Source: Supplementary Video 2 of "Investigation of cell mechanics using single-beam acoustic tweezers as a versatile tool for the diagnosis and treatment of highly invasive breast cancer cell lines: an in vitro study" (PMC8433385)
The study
The authors use a tightly focused high-frequency ultrasound beam to trap and deform single suspended human breast cancer cells and estimate their stiffness. They also test what the beam does to a single cell at higher driving voltages.

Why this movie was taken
It belongs to the high-voltage, single-cell part of the work. An MDA-MB-231 cell (highly invasive human breast cancer line), detached with trypsin-EDTA and resting on or just above a Petri dish, is filmed through an inverted microscope. There is one greyscale panel and no fluorescent marker is described. The transducer is driven at 70 MHz (focus about 17 µm wide, pulses repeated at 1 kHz). Input voltage is stepped rapidly from 0 to 69.5 Vpp, then raised gradually to 79.0 Vpp. Printed labels give the cell line, ultrasound OFF or ON, and "Increasing acoustic pressure". The stated total duration is 8 s; whether playback is real time is not stated. There is no clock or scale bar in the frames shown; cells in the study average about 20 µm across.

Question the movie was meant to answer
What, if anything, changes in the cell and its surroundings when the ultrasound is switched on and its voltage is raised?

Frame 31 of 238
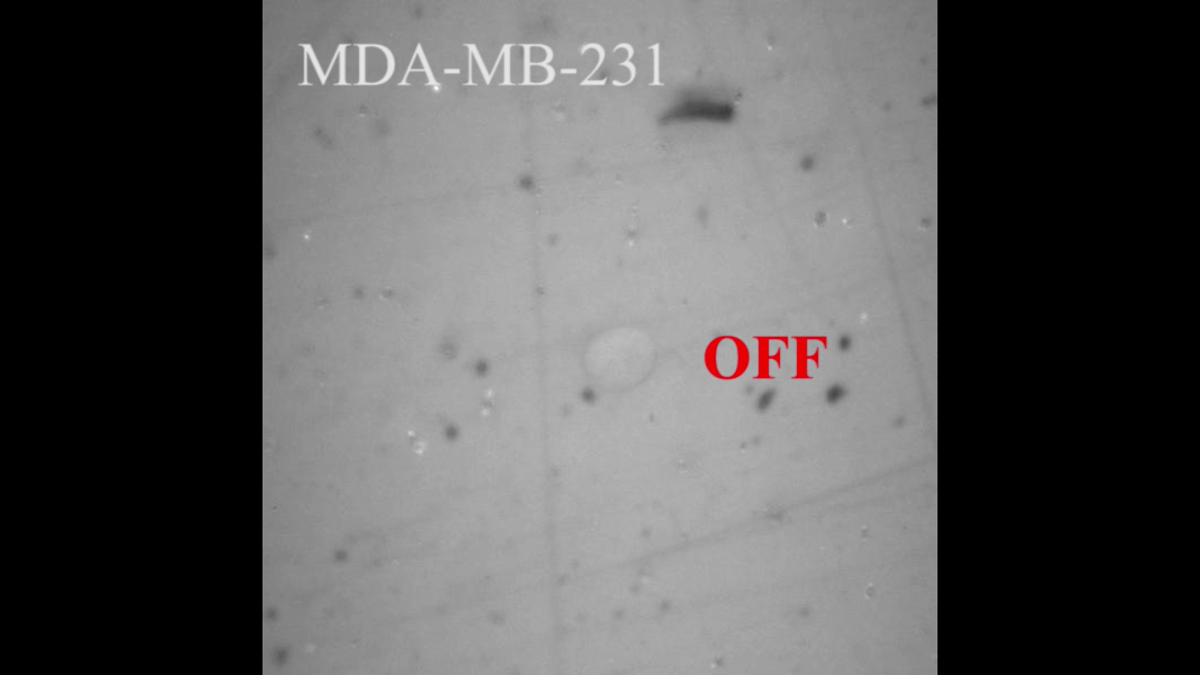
The system is a single MDA-MB-231 cell: a plasma membrane anchored to a thin contractile actomyosin cortex, around cytoplasm, intermediate filaments and a large nucleus. On a dish this line normally spreads and crawls as a mesenchymal cell, gripping its matrix through integrins. Trypsin-EDTA cuts surface adhesion proteins and removes the divalent cations they need, so cortical tension pulls the freed cell toward a sphere. Here the cell is a smooth, slightly oval disc with a thin, faint rim and no visible blebs or protrusions, as expected of a detached cell whose membrane and cortex are still joined. Refraction alone makes this weak contrast, so the nucleus cannot be picked out and membrane integrity is inferred from the outline.

The experiment will load this cell with a 17 µm focus, comparable to the study's average cell width of 20 µm, though nothing in view yet gives the size of this one. Radiation force could draw it to the beam axis and squeeze it, resisted by cortex, cytoplasm and nucleus; in other work this line deforms more in an acoustic trap than two weakly invasive breast cancer lines (PMC4897707). At high voltage, streaming fluid could also push or shear it, and the membrane might tear from its cortex or rupture.

Ultrasound is off, so this is the unloaded baseline: one rounded, apparently intact cell, against which later displacement, deformation or damage can be judged.

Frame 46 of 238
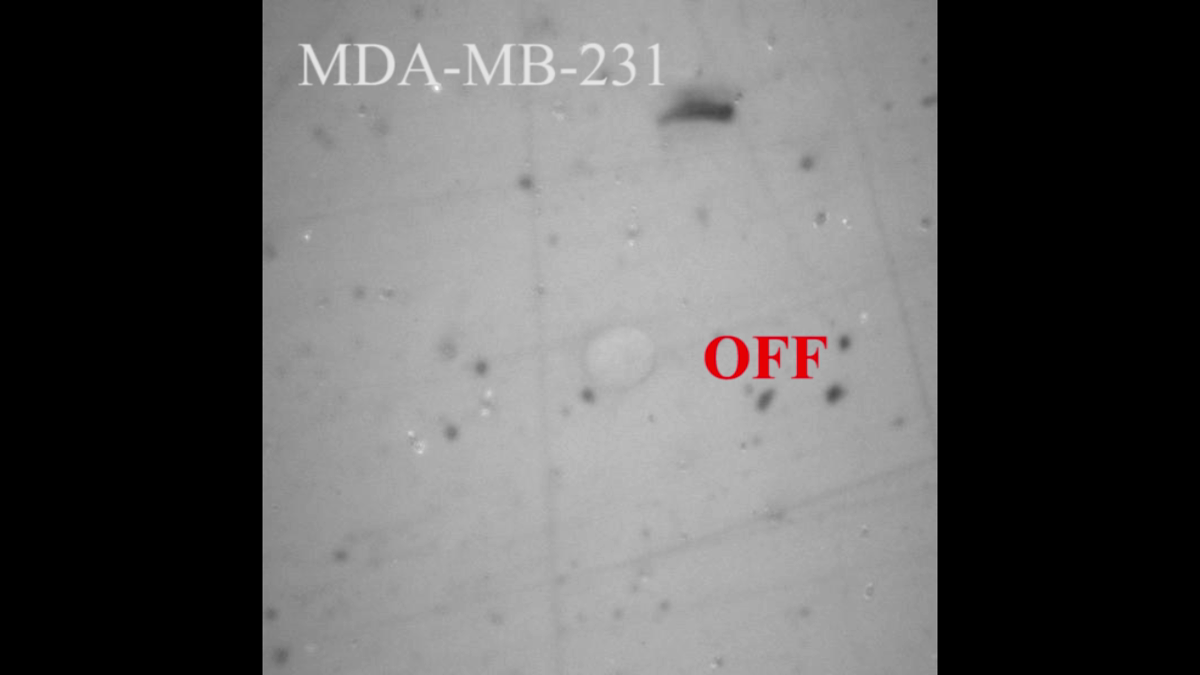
The cell did not visibly change: with the ultrasound still off, it keeps the same smooth, slightly oval outline and position, with no bleb or protrusion. That is what a mechanical steady state would look like, with inward cortical tension balanced by cytoplasmic pressure. The slight overall brightening affects the whole field, so it is illumination rather than a change in the cell.

The cell also holds its place relative to the small particles around it, so no appreciable flow is carrying it. It is probably settled on the dish under its own weight, perhaps with some weak contact, though a still cell in quiet fluid would look the same. The interval is only about half a second of movie time; in other work, reattachment and spreading of trypsinised cells take minutes, so their absence says little about viability. A stable baseline does mean that sudden displacement or deformation after switch-on would be hard to attribute to drift.

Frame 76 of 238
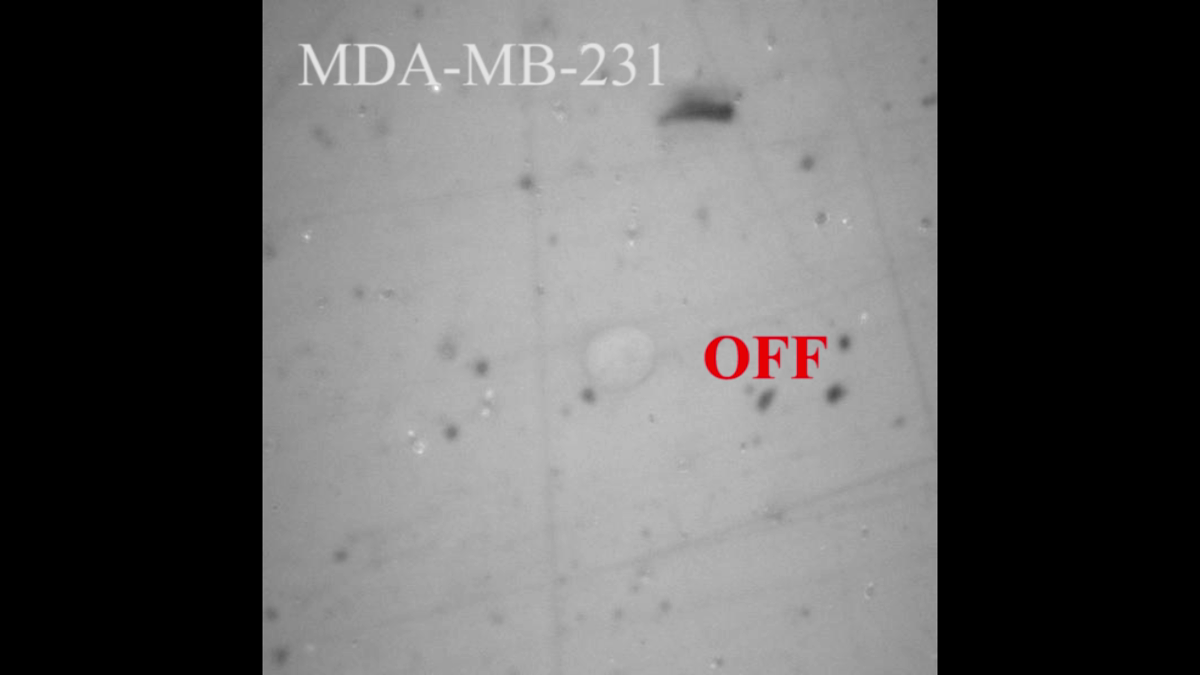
The cell did not visibly change over roughly another second of movie time. With the ultrasound still off, it keeps the same slightly oval outline and position beside its neighbouring particle, and faint differences inside it are no larger than image noise.

This extends the resting baseline to about 1.5 s. In other work, blebs on detached cells typically swell over seconds to tens of seconds as pressurised cytoplasm pushes membrane off the cortex, so the still rim argues against vigorous blebbing here but cannot exclude slow remodelling. The surrounding particles and dish scratches are equally still. Because many of those particles may be stuck to the dish, the cell's own immobility is the better sign that any flow is too weak to move it, or that it is lightly held. A passive mechanical response to the beam could appear much faster than an active cytoskeletal one, making the timing after switch-on informative.

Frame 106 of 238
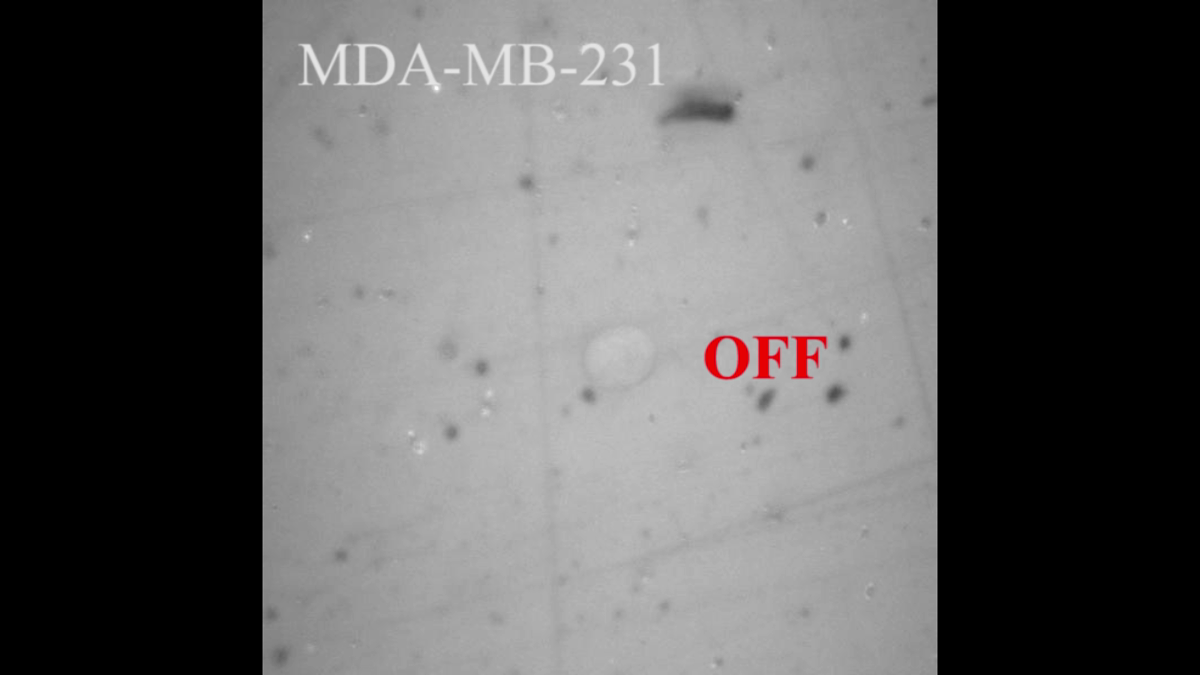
The cell did not visibly change over about another second with the ultrasound still off. It keeps its slightly oval outline beside the same particle, with no bleb, indentation or protrusion, and its rim has held its place to within about 1–2% of its width.

The unloaded baseline now spans about 2.5 s of movie time. Its stillness does not show that the cell has attached: a 20 µm sphere in water should diffuse only a few tenths of a micrometre in that time, so a loose cell settled on the dish would look just as quiet. How readily it moves under the beam should be a better test of how loosely it is held. The persistent ovalness probably reflects its resting shape or incomplete rounding after detachment, so it should not later be counted as acoustic deformation. The half of the cell nearer its neighbouring particle is also slightly dimmer at rest, which likewise belongs to the baseline.

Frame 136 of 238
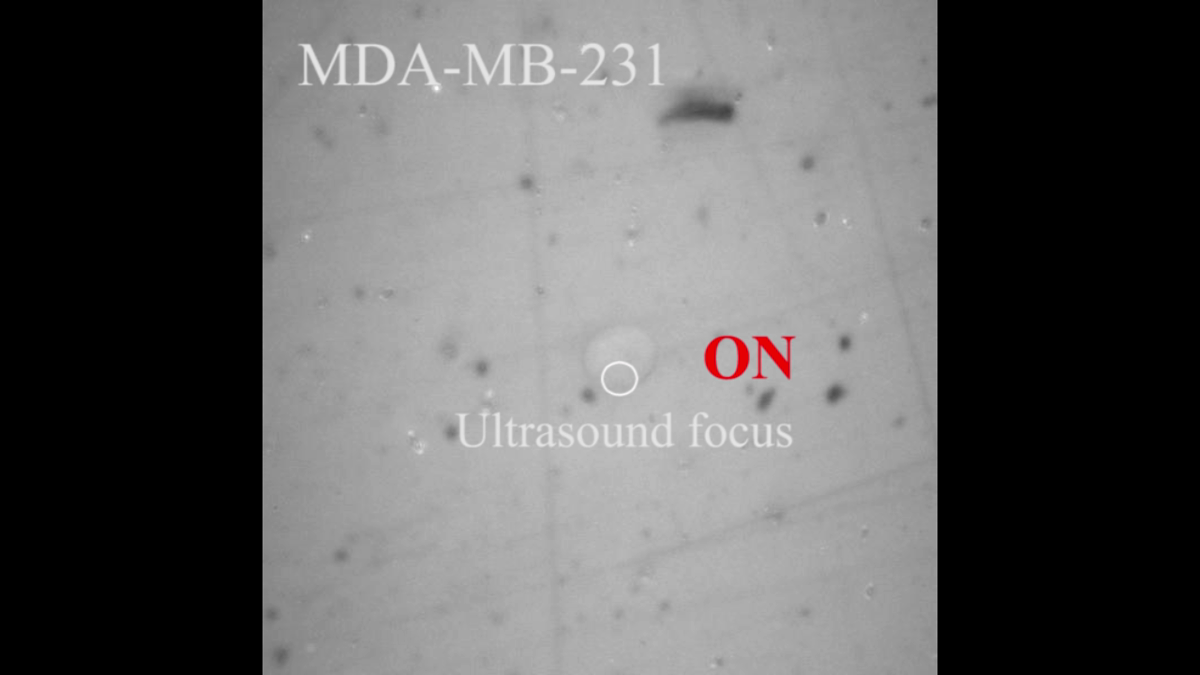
Ultrasound is now on, but the MDA-MB-231 cell has not visibly responded: its rim and its position beside the neighbouring particle match the unloaded baseline. The marked focus overlaps one edge of the cell rather than its centre, so loading should be asymmetric, acting first on the membrane, cortex and cytoplasm there. If the ring is to scale, it spans only a little over half the cell's width.

An off-centre trap should draw a loose cell toward the beam axis. Its stillness could mean that weak adhesion or friction with the dish resists the force, or simply that too little time has passed, since this is the first image after switch-on. The cell is slightly dimmer inside the ring than on its far side, but it was equally so with the beam off, so this is not a sign of indentation. The particles are also still, so there is no visible sign of streaming yet.

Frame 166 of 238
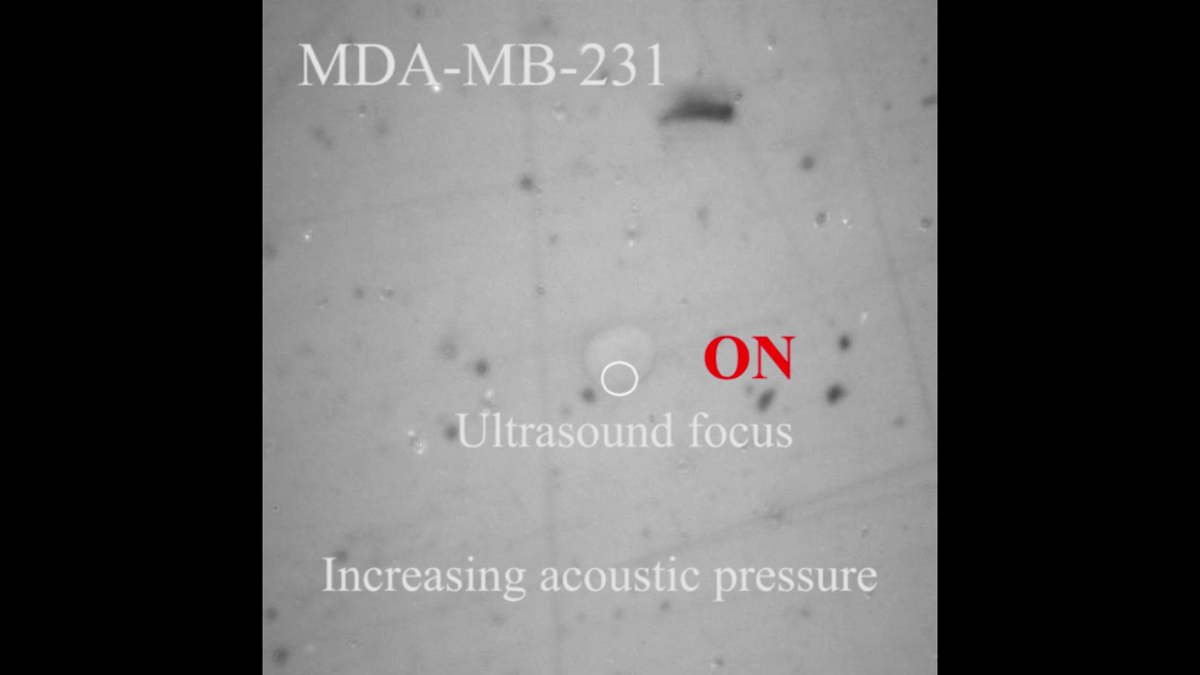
The MDA-MB-231 cell is still holding against the beam. The acoustic pressure is now labelled as increasing, yet the cell has not moved toward the focus, and its outline, rim and internal shading still match the resting baseline, with no bulge, bleb or rupture. The stretch of rim nearest the focus is partly hidden by the marking, so a small local dent there could be missed.

About a second under load without capture makes "too little time" a weaker explanation for the stillness. In the study's low-voltage trapping movie (at most 20 V), a cell of the same line lying across the edge of the trap jumped wholly into it about 0.6 s after the ON label, so this cell is probably held by residual adhesion or friction, or lies at a different height in the beam. The cortex may be bearing any local stress elastically. The ramp is modest: 69.5 to 79.0 Vpp would raise radiation force by roughly 30% if force scales with voltage squared. Any failure would therefore probably reflect a threshold, or accumulated exposure, in the membrane, its cortical anchorage, the surrounding fluid or the dish. Neighbouring particles remain still, so no streaming is evident.

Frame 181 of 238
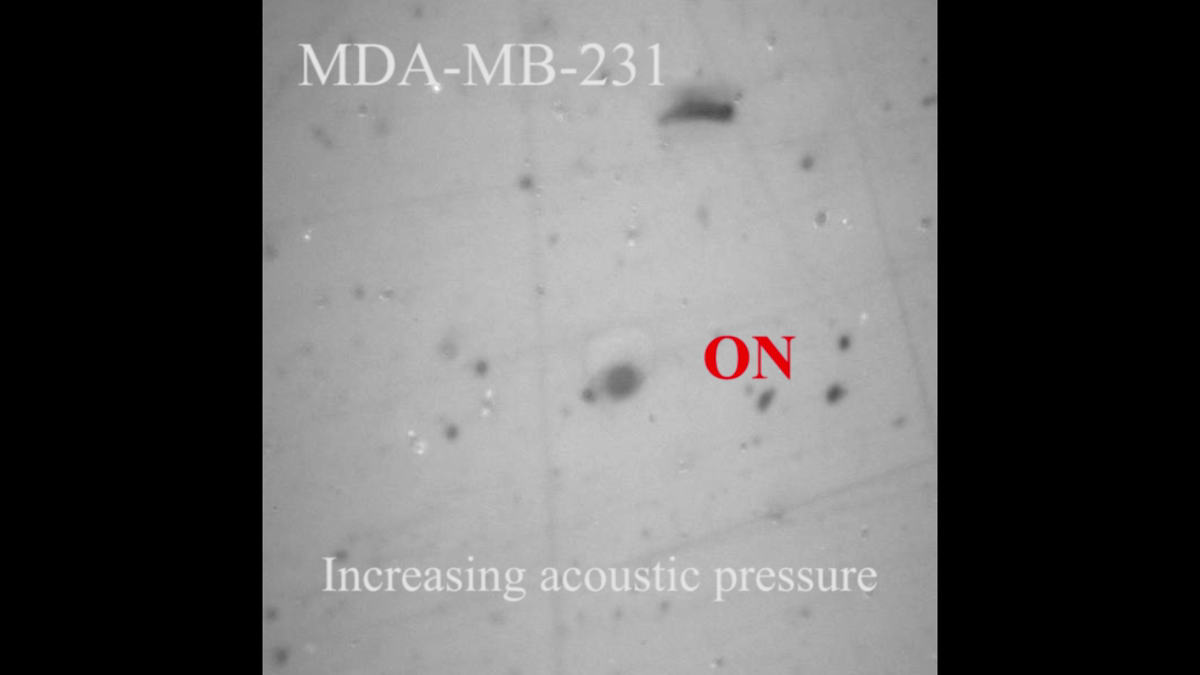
The system has crossed a threshold: between two images half a second apart, as acoustic pressure rises, a dense, soft-edged body appears almost exactly at the marked focus, overlapping the exposed side of the MDA-MB-231 cell. It is roughly half the cell's width, close to the marked focal spot in size, and a faint grey bridge joins it to the neighbouring particle. The rest of the cell keeps its position and outline, but its contrast against the fluid has fallen by about a third.

This is far too fast for apoptosis or cytoskeletal remodelling, if playback is near real time, so the cause is probably physical. Its place and size follow the beam rather than the cell, and the authors describe a black circular mark formed on the dish surface, with the cell killed simultaneously. A heat mark in the plastic fits that account; a vapour or gas bubble, or cell protein coagulated at the focus, could also darken the spot. The cell's fading contrast would fit loss of contents through a torn membrane, but scattered light or a small change of focus could produce it too, and neither rupture nor death is directly visible. Neighbouring particles remain in place, arguing against strong bulk streaming. The cell has not been drawn whole into the focus, so this is local damage rather than capture.

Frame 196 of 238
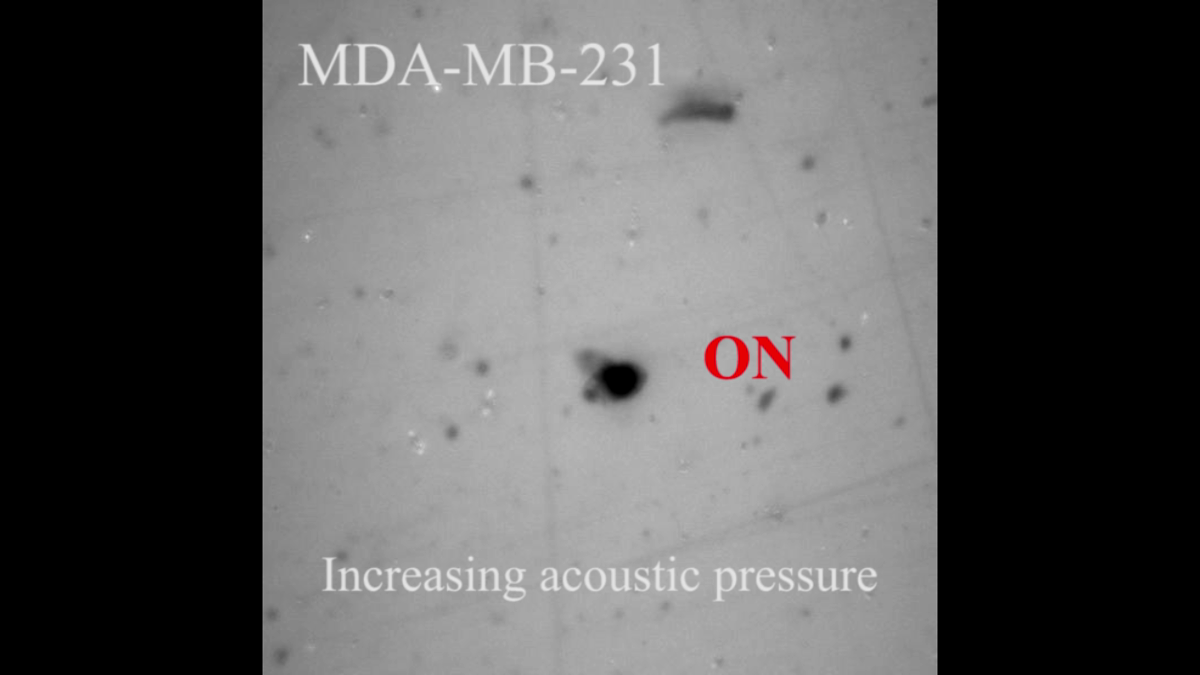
The MDA-MB-231 cell is no longer recognisable as an intact body: within about another half second of rising pressure, the pale part that lay clear of the focus has lost its contrast and rim, and the patch at the focus has become fully opaque. The darkened area now roughly equals the cell's resting footprint, though it covers only about half of it. A hazy lobe extends from the core across the cell's former margin, while the neighbouring particle is partly merged with the dark mass. Loss of the outline fits rupture of membrane and cortex, with contents dispersing or being drawn into the focus, though release is not seen directly, and a cell hidden in the haze or pushed out of focus could look similar.

An unstained cell absorbs little light, so this opacity cannot be condensed cytoplasm or nucleus alone. It more likely involves damaged dish plastic, as in the authors' account of a mark on the dish, or strong scattering by a gas or vapour bubble, perhaps with coagulated protein. The dark core stays at the focus and distant particles keep their places, so the damage remains local.

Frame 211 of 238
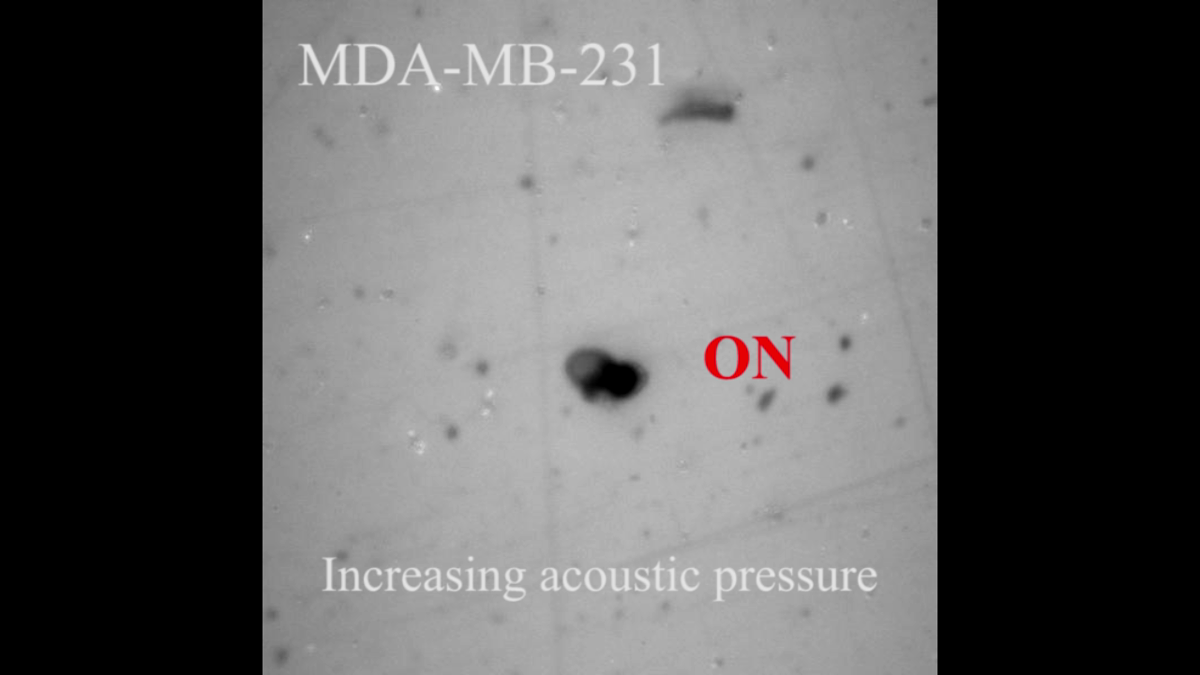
The damaged region is now spreading out of the focus to one side, past the near margin of the MDA-MB-231 cell's old outline. Over about half a second the hazy lobe has become a rounded grey body with a darker rim, and opaque material bridges it to the core and the neighbouring particle. This body straddles the former cell edge, with much of it outside, and about half of the whole darkened area now lies beyond where the cell was. The core keeps its place and its other edges, but the bridge enlarges the opaque area by about half.

That position makes a simple densified cell unlikely, although torn or displaced cell material could have been pushed there. The dark rim and paler centre would suit a second bubble, or marking and softening of the dish beneath. Active blebbing is unlikely, because a bleb of clear cytoplasm should not scatter this strongly, and blebs in other work take about 10–30 s to expand (PMC4632591).

Two faint specks have appeared on the opposite side of the core from the cell, roughly 0.8 and 1.4 cell widths out. They may be debris thrown or carried outward by local flow, though drifting particles would look the same in a single image. Distant particles remain still, so the injury is still local.

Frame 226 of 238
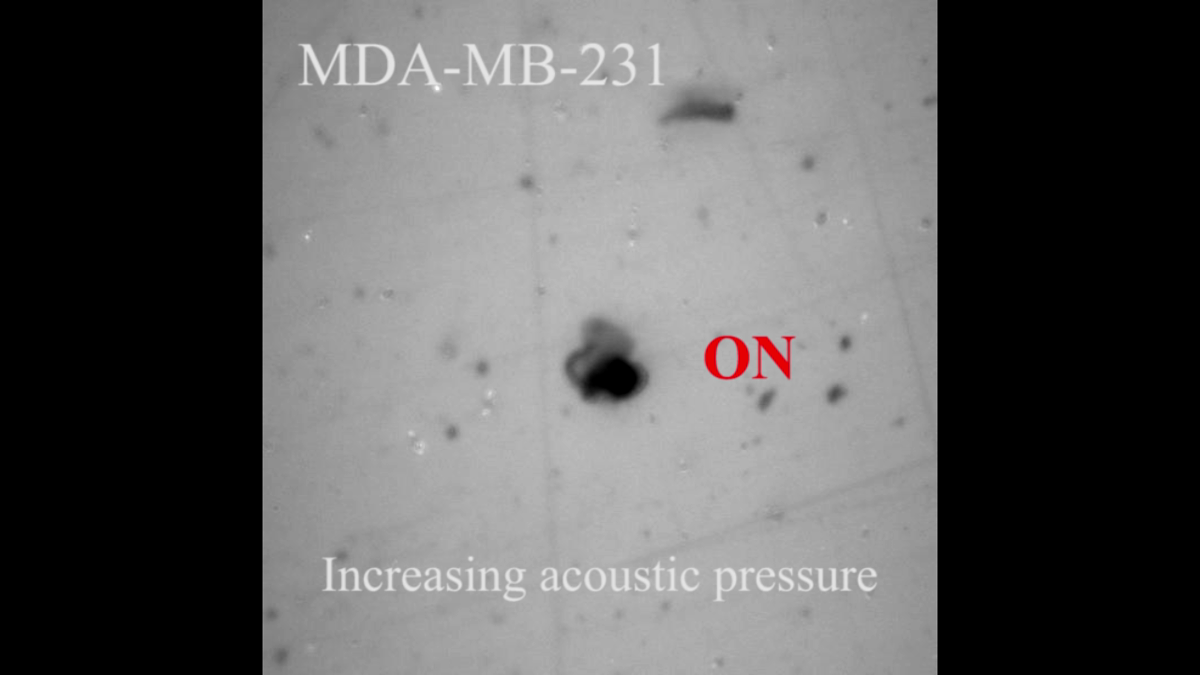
The damage is still being reshaped under continued driving, with something changeable around a core that stays fixed. In about half a second the grey body at the edge of the MDA-MB-231 cell's old outline has lightened a little in a small inner patch, while its dark curved rim stays in place and opaque material encroaches from the core. A soft grey lobe of similar width now extends over the far part of the cell's former place and slightly beyond it. The whole darkened area has grown by about a third, to about 1.7 times the resting cell, and covers nearly all of its footprint.

Because the first body's rim persists, the new lobe is better read as an addition than as the same mass moved around the core, although some grey material could have shifted. Coagulated cytoplasm should not spread this far beyond one cell by itself. A gas or vapour pocket, or dish plastic being marked in successive patches, could change this fast; dispersed cell remnants might contribute. The fixed rim could be a mark in the dish or a stuck cell remnant.

Both faint specks are gone, so they were mobile or transient, though their origin is unknown. Distant particles remain still, so any flow is local. No intact cell is recognisable, and the lobe is too fast and dense for ordinary blebbing.

